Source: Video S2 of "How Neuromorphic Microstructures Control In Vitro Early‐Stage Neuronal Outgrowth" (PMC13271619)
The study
The authors print arrays of microscopic pillars shaped like dendritic spines (thin, stubby or mushroom-shaped) at three densities by two-photon polymerization, coat them with poly-L-lysine, and culture primary cortical neurons from chicken embryos (9 days of incubation) on them to study early outgrowth and adhesion.

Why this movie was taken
It is one of nine live recordings, one per combination of shape and density. This one is listed as the high-density (0.28 spines/µm²) stubby array. Transmitted-light imaging (brightfield in the text), one grey panel, no fluorescent marker, 37 °C, within the first 24 h after seeding; 73 frames. Frame interval and scale are not given, and no clock is printed. The regular grids of dots are the printed arrays; flat substrate lies between them. Several grids of different spacing are in view, so which is the named stubby array, and whether the file matches its caption, is not certain.

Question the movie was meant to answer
How do neurites and their growth cones behave over time on and around the microstructures, and does this differ from the flat surface?

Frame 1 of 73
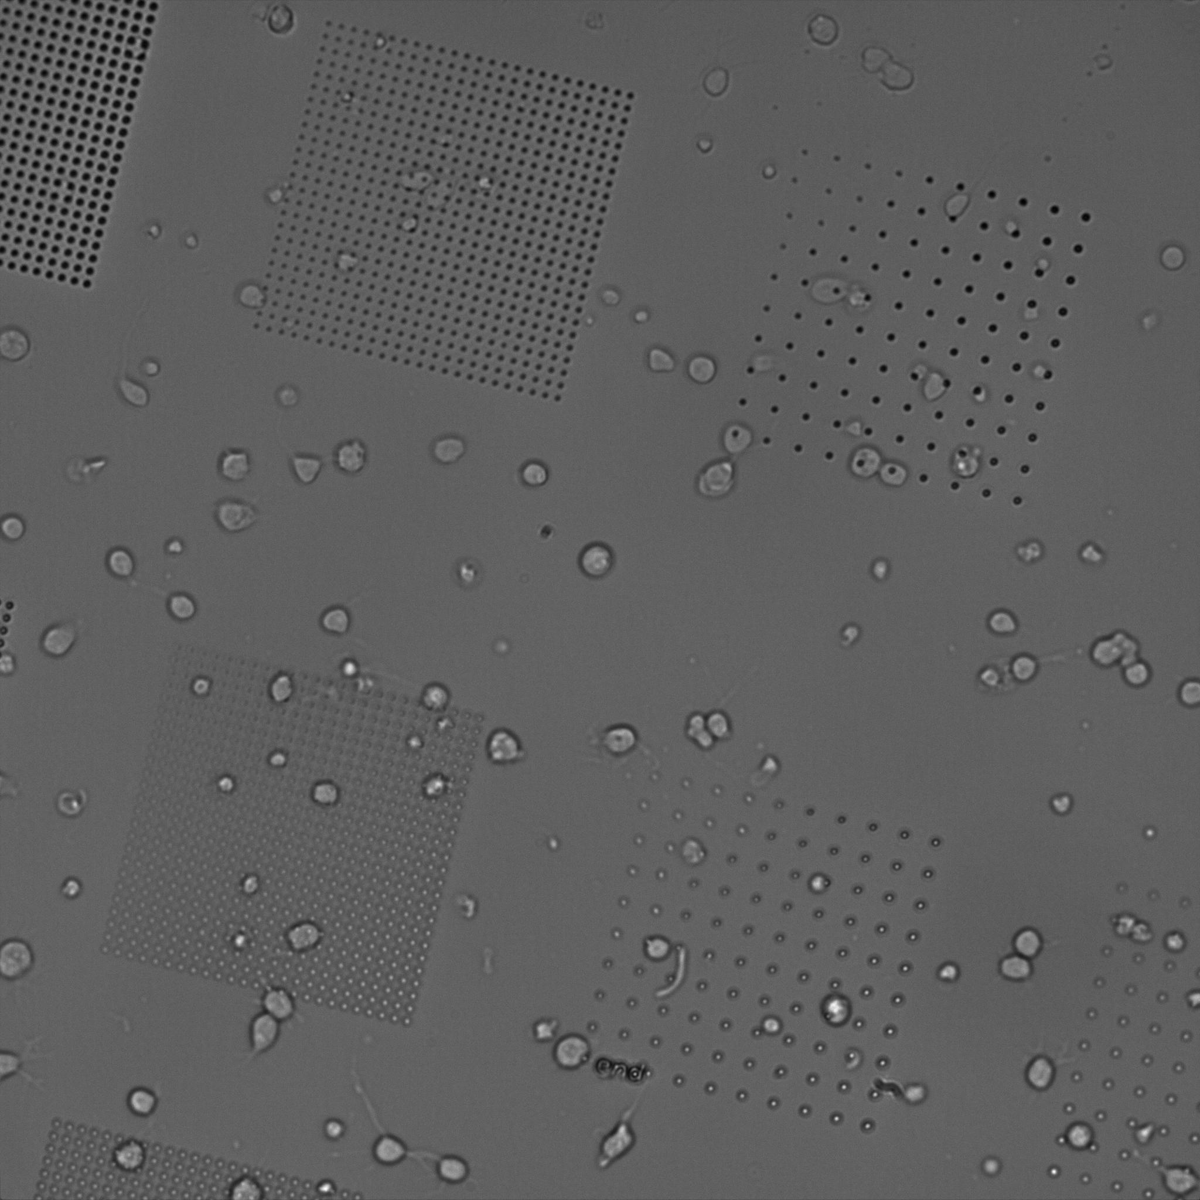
Chick cortical neurons, stripped of their processes by dissociation, are rebuilding polarity after landing on poly-L-lysine, whose positive charge holds the negatively charged cell surface. In cultured neurons generally, an attached soma puts out filopodia and lamellipodia, and some of these become neurites led by growth cones. There, actin polymerizes at the front and flows rearward under myosin II, adhesions couple that flow to the substrate to give traction, and microtubules advance behind to consolidate the shaft. Because the coating should cover pillars and flat ground alike, the experiment mainly asks whether spine-like relief changes where growth cones explore, grip, turn or stall.

The culture is at an early, unsynchronized stage. Most somata are still rounded, singly or in small clumps, while a minority have begun outgrowth. On flat ground, one cell near the lower edge extends a long process over open ground and another toward a neighbour, a spindle-shaped cell nearby tapers into a neurite, a cell left of the upper dense array trails a long, fine process, and two somata left of the lower dense array are already joined by a thin bridge. Within the lower dense array, an oval soma sends a thin process between pillars toward the pair at the array's edge, easily lost in the grid pattern. The small, irregular bodies are probably dying cells or fragments from dissociation. One frame cannot show which processes are growing.

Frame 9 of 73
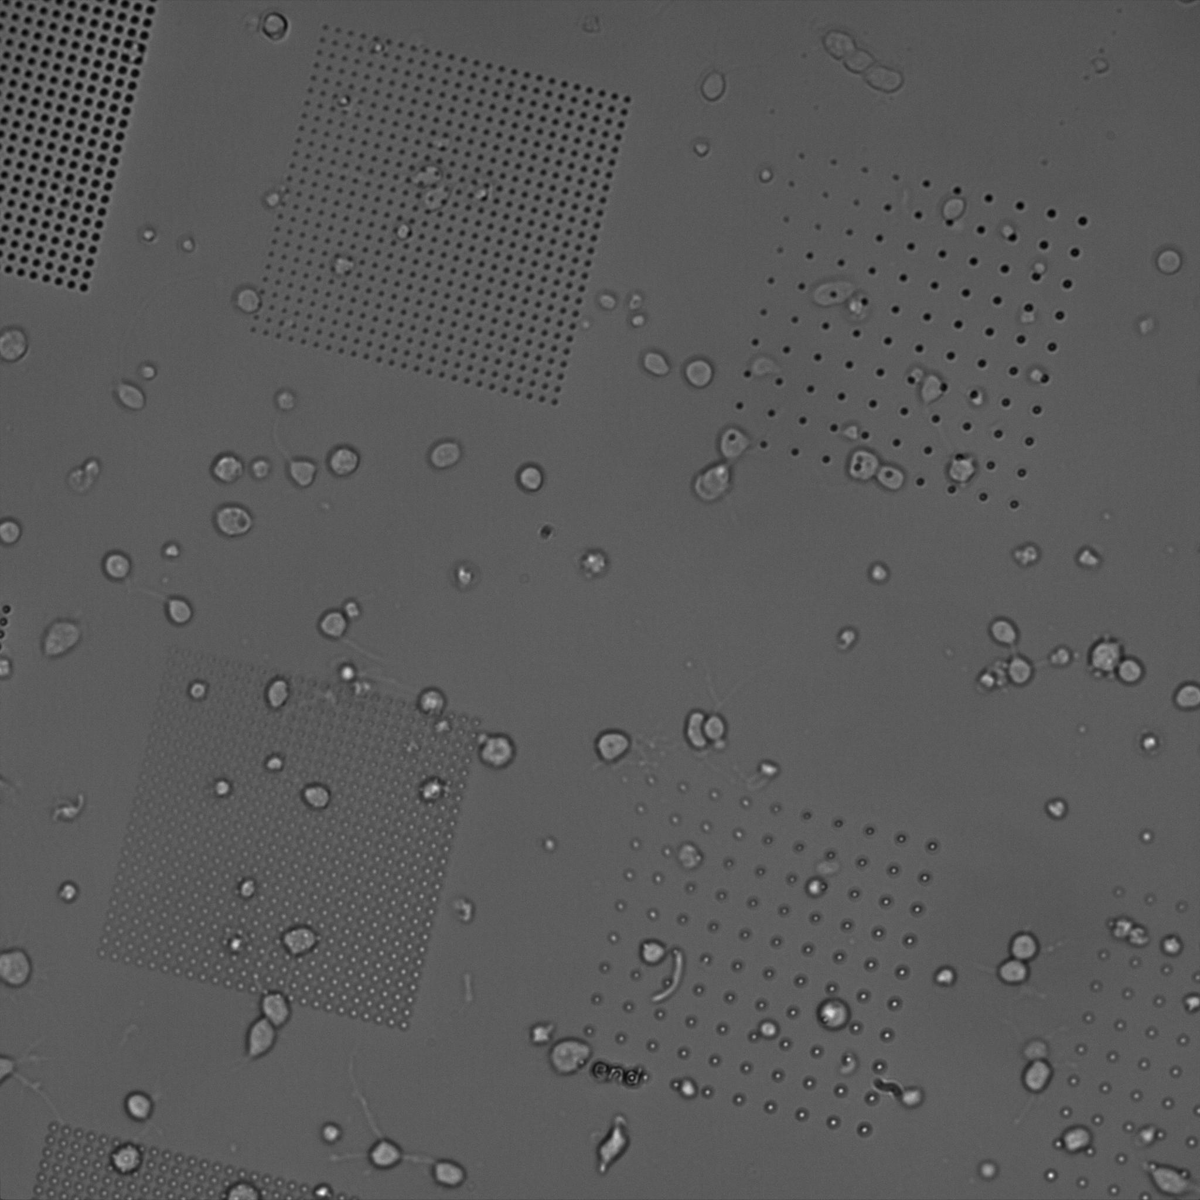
These neurons are exploring and linking at the same time, on relief as well as on flat ground. In the upper-right sparse array, a soma among the pillars sends a thin neurite past the nearest pillar to a lumpy soma close to the array's lower edge, so sparse relief permits outgrowth and contact. The branched neuron at the left edge has sent a longer neurite to the corner of the lowest dense array. Beside the lower-right sparse array, a flat-ground pair and the soma below it extend processes toward each other. Losses occur too: the spindle-shaped cell near the lower edge no longer shows its thin leading tip. The long arc left of the upper dense array and the long process of the lower flat-ground neuron both persist, suggesting firmer anchorage.

Somata on dense pillars are also growing processes, although the grid nearly hides them. The oval soma in the lower dense array keeps its process and adds a second, parallel thread toward the edge pair, and one of two touching somata in the upper dense array extends a fine process away from its partner. At the top, a lone soma has closed the gap to a nearby pair, by contact-driven migration or passive movement. A large round cell on flat ground has collapsed into a small, granular body, probably dying.

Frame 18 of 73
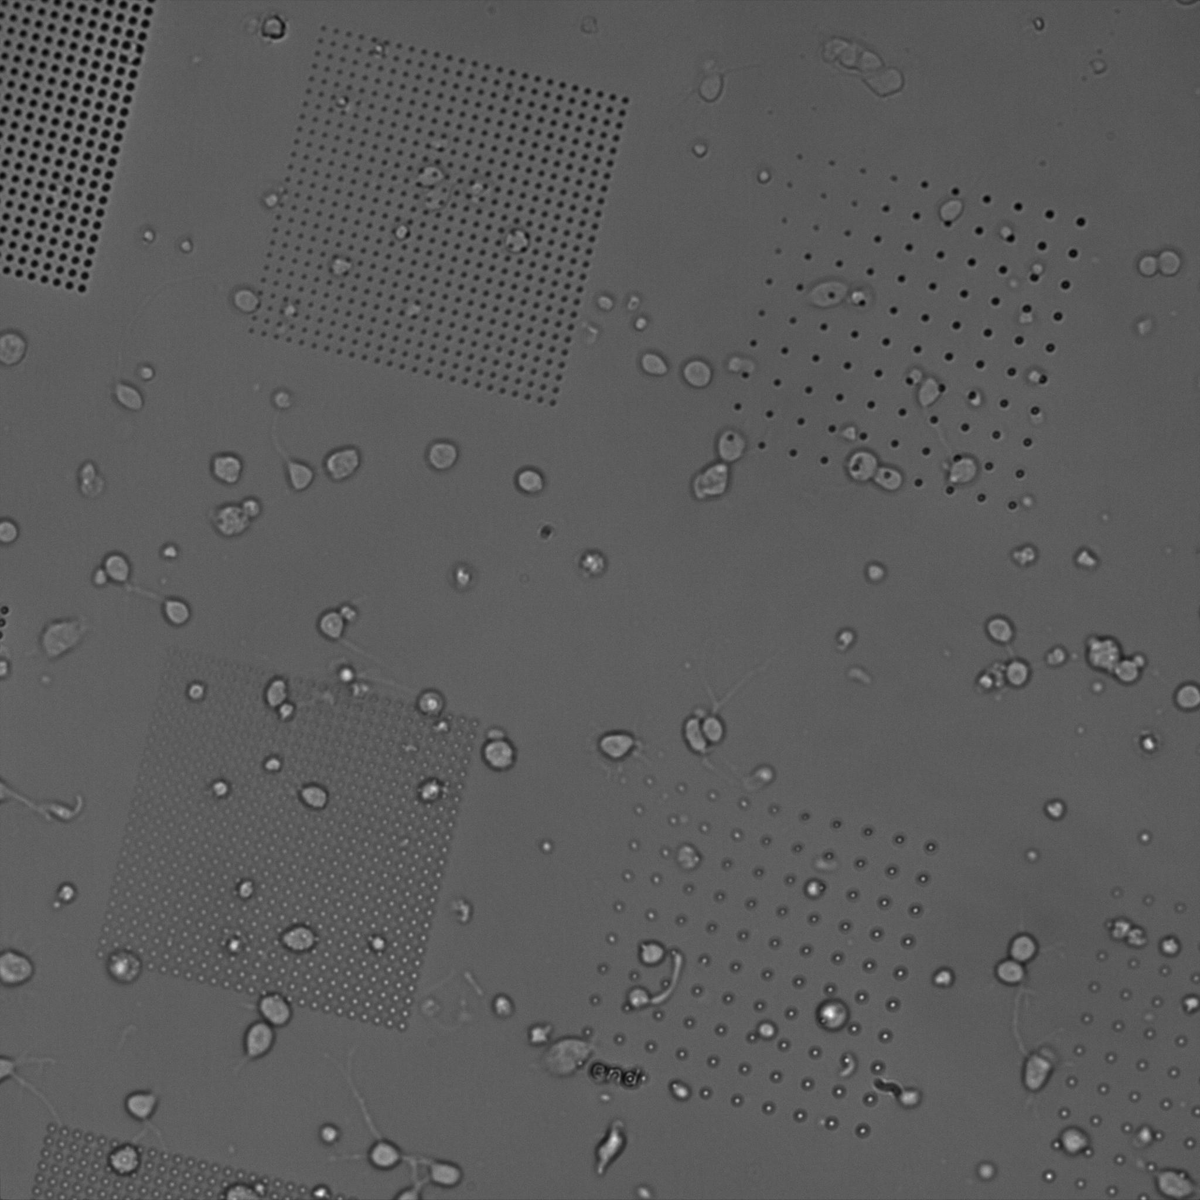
Outgrowth is gaining on loss, and neurites are linking somata on both surfaces. Beside the lower-right sparse array, the facing processes of the flat-ground pair and the soma below meet early and then thicken into one bridge, as expected when two growth cones touch and microtubules consolidate the contact, although frames alone do not show function. Near the lower edge, a new cell lands abruptly beside the linked neighbours and within two or three frames has sent processes to their bridge, so a settled cell can break symmetry quickly. The twin cells above the central sparse array have lengthened a neurite over open ground, and the neurite between the two somata in the upper-right sparse array has become thicker.

Dense relief is being entered as well. Near the lower left, a rounded neuron becomes tapered and its forked process runs onto the lowest dense array, one branch reaching a soma there. In the upper dense array, the fine process of the touching pair is longer, and the oval soma in the lower dense array keeps both threads. Newly appeared bodies on pillars and flat ground show that cells are still settling, so some lag reflects later attachment. The top cluster has flattened and become angular, consistent with stronger spreading adhesion.

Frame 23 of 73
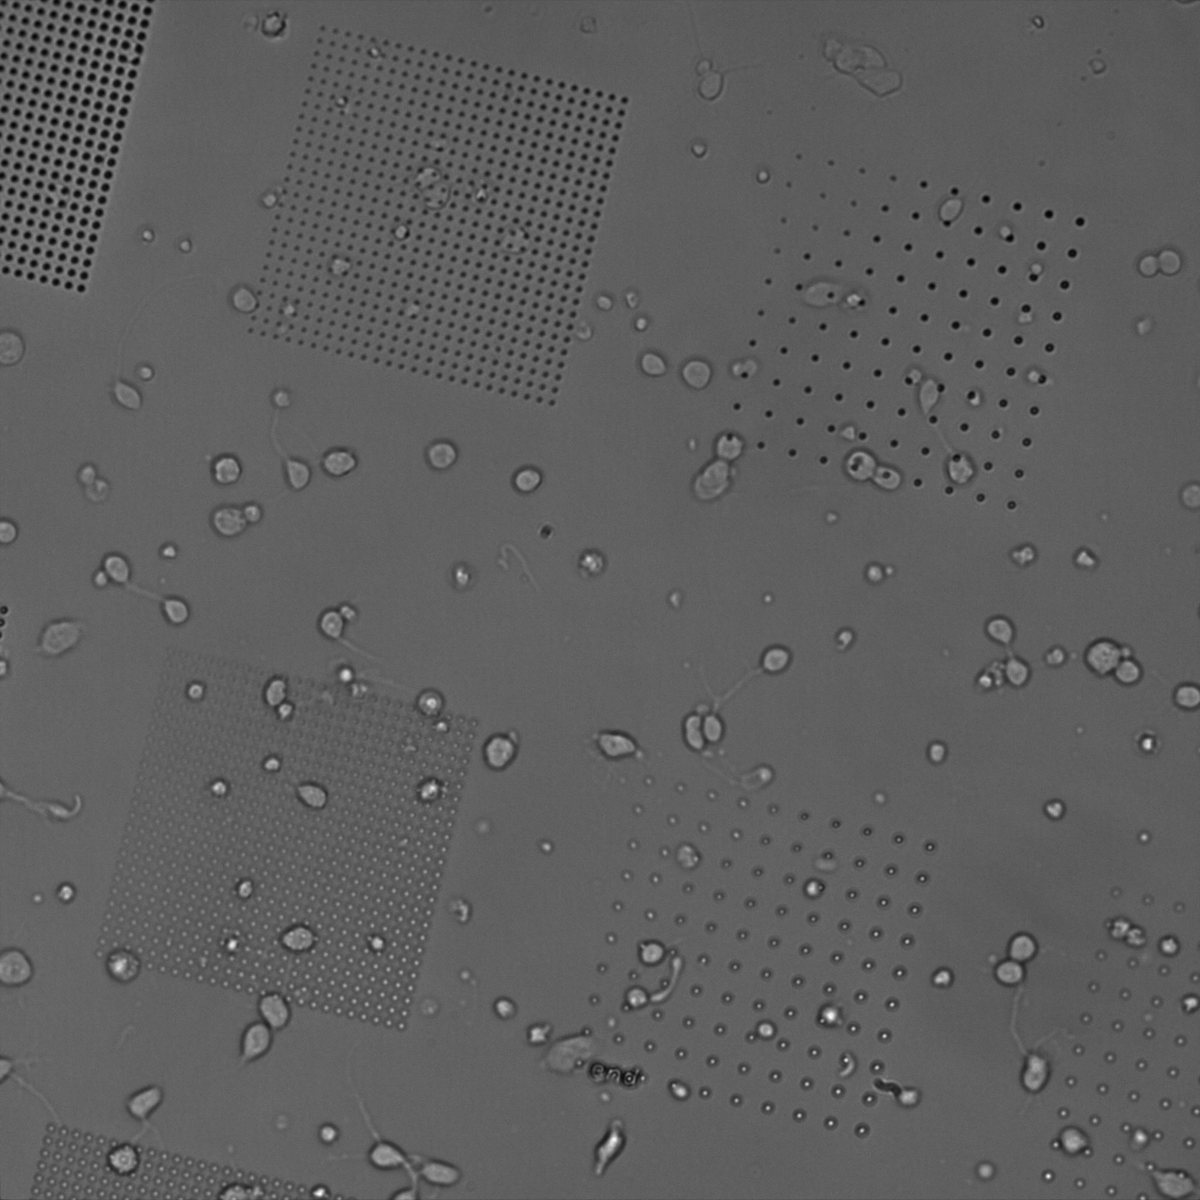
Connections are now forming partly by capture: a soma arrives abruptly at the far end of the twin cells' upper neurite, above the central sparse array, and over the next few frames comes about 15% closer to the twins while the shaft stays straight between them. The sudden arrival suggests a settling or drifting cell held by coating or neurite adhesion, and the inward movement fits a shaft that then takes up tension. The cell that landed near the lower edge has thickened its connection to the two neighbours into a three-way junction. The lone soma near the top now extends a much longer process out of view, consistent with sustained assembly and traction on flat substrate.

The cell left of the upper dense array keeps its long, curving process. On the lower dense array, one central soma has become pointed toward a small body beside it, and the oval soma nearer the edge still holds its two threads to the edge pair, so some neurites there last many frames.

Near the right edge, a lumpy body has become rounder and smoother, possibly through bleb retraction or swelling. A large round cell on the central sparse array abruptly gives way to a smaller bright body, through either collapse or detachment.

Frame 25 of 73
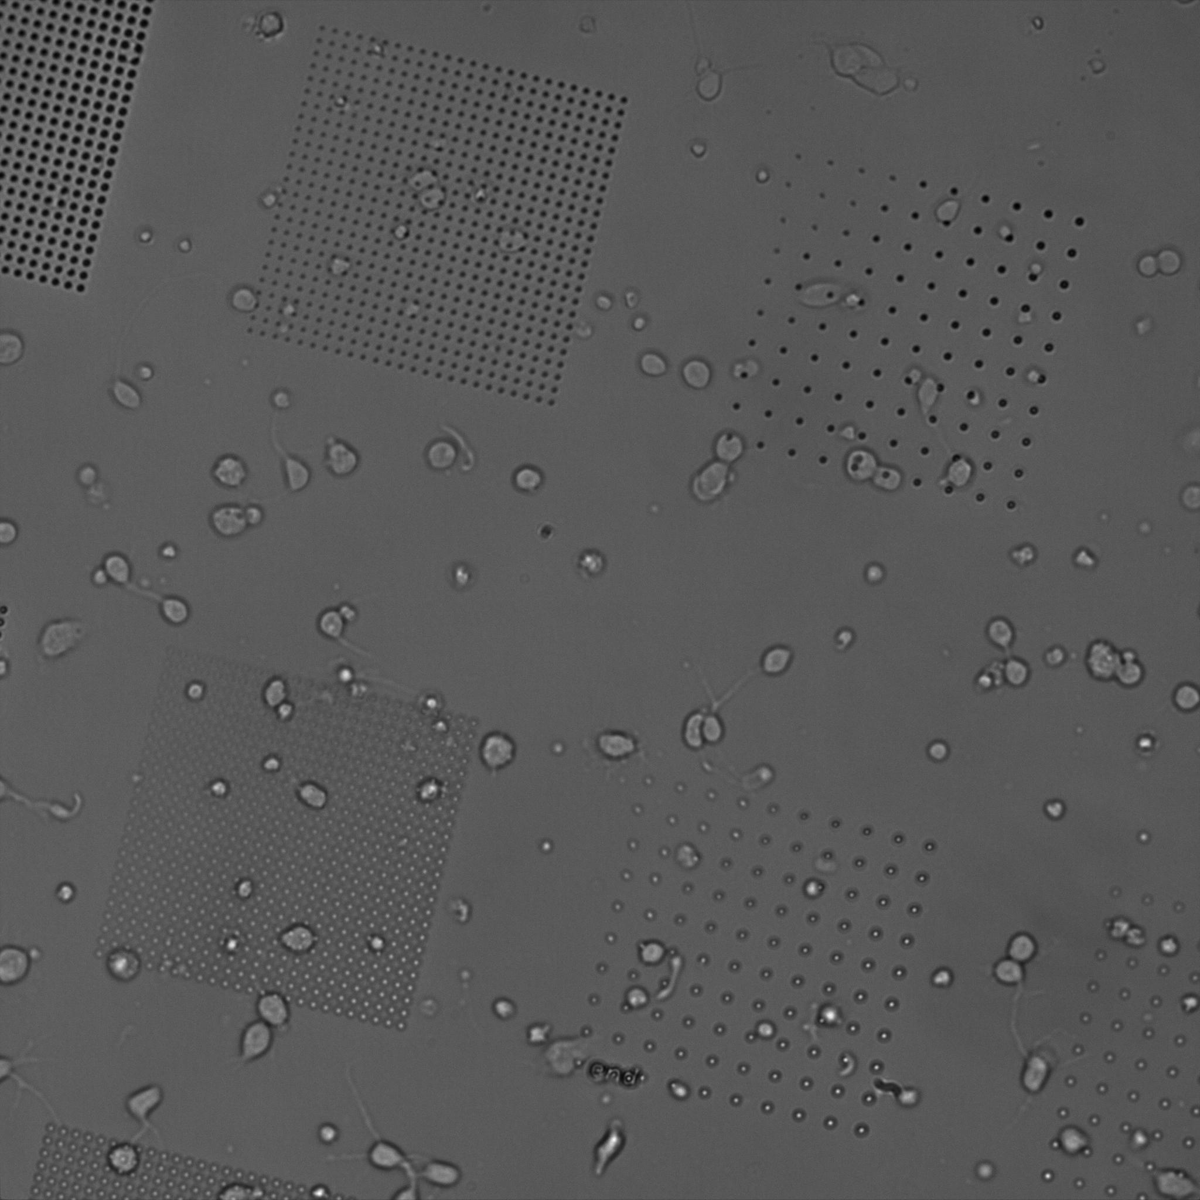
These neurons are still remodelling their edges faster than they commit to an axis, while established bridges hold. The soma captured at the end of the twin cells' upper neurite stays tethered and looks more angular, as if gripping the substrate. The lower cell of the bridge beside the lower-right sparse array shows additional fine processes reaching among the pillars, probably exploratory protrusions.

On the lower dense array, the pointed central soma looks rounder, so its tip was at least partly an edge that relaxed, whereas the oval soma near the edge keeps its threads between the pillars. The top cluster is drawing together into a more compact mass, probably through cortical contraction and tighter contact between its cells. Near the right edge, the smooth body is lumpy again, which favours reversible blebbing over steady swelling.

At the lower dense array's upper-right corner, a large soma abruptly leaves only a small bright body, through detachment or collapse. The curved filament beside a round flat-ground soma is probably a drifting fragment, since similar loose pieces appear elsewhere, rather than a new neurite.

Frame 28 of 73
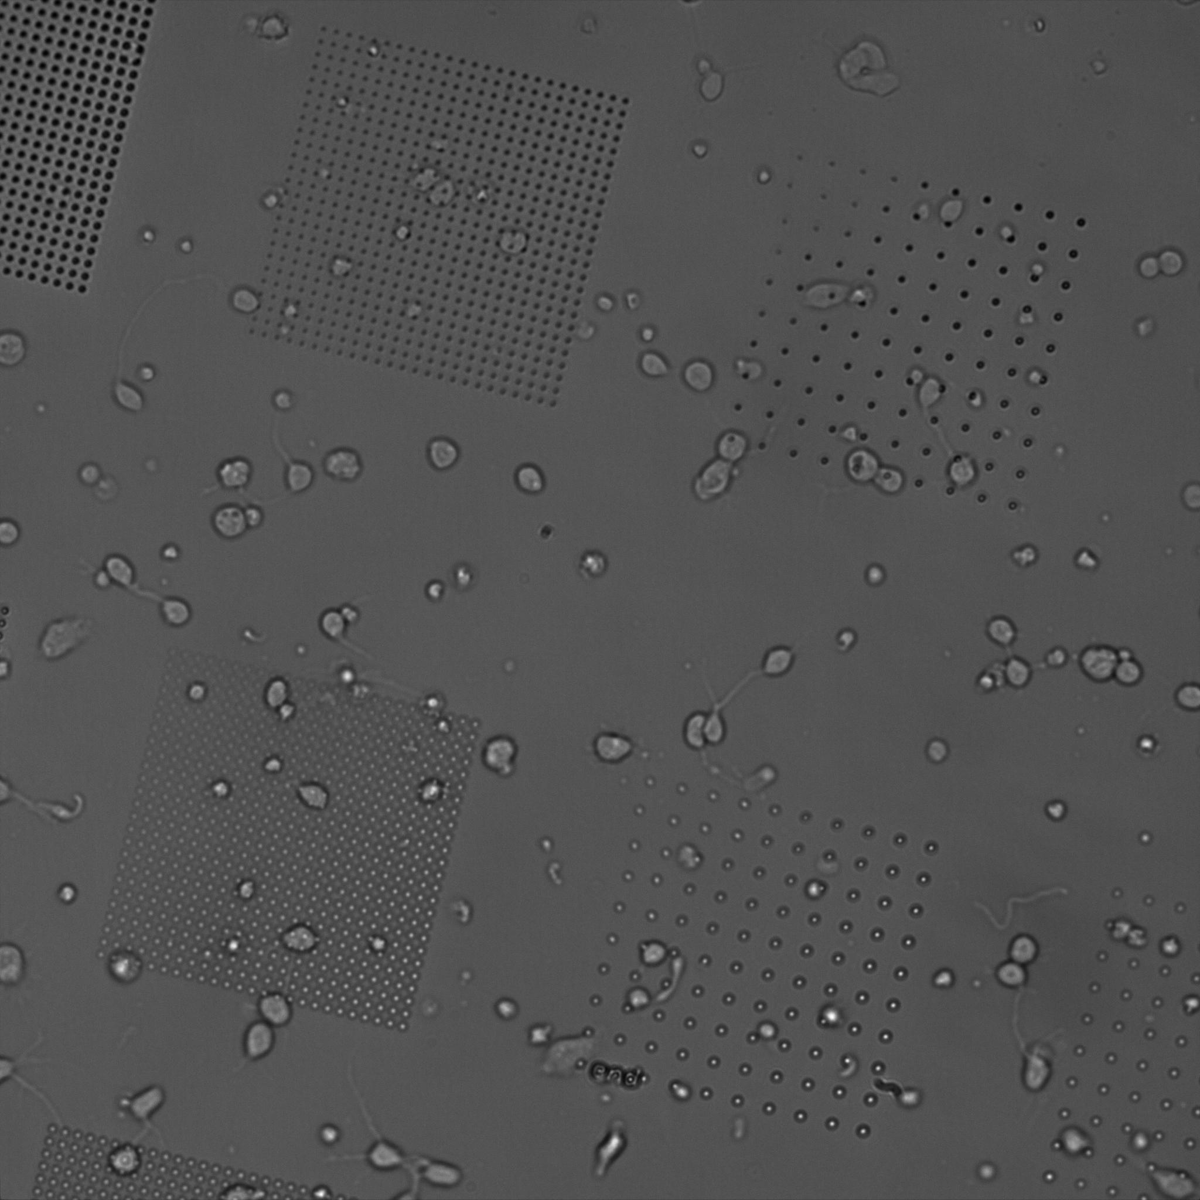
A neuron on flat ground is strengthening a second axis: below the upper dense array, the cell already linked upward to a small soma also has a thin thread from its opposite side toward a small body by its lumpy neighbours, and this thread now brightens and curves up toward the nearer neighbour. That fits a growth cone shifting its contact by actin assembly and traction, though contact is not proven. The lumpy neighbour shows a short process of its own. Left of that array, the long curved neurite persists and its far end lies near a soma at the array's corner, as if exploring up to the pillar edge.

Beside the central sparse array, a soma that has kept changing its fringe of filopodia still points them mostly toward the twins, without a stable neurite. In the upper dense array, the touching pair now also shows a second fine process directed away from the first, so those cells are becoming bipolar between the pillars. The large lumpy body near the right edge is smooth again, supporting reversible blebbing. The curved filament has gone and others appear elsewhere, confirming drifting fragments.

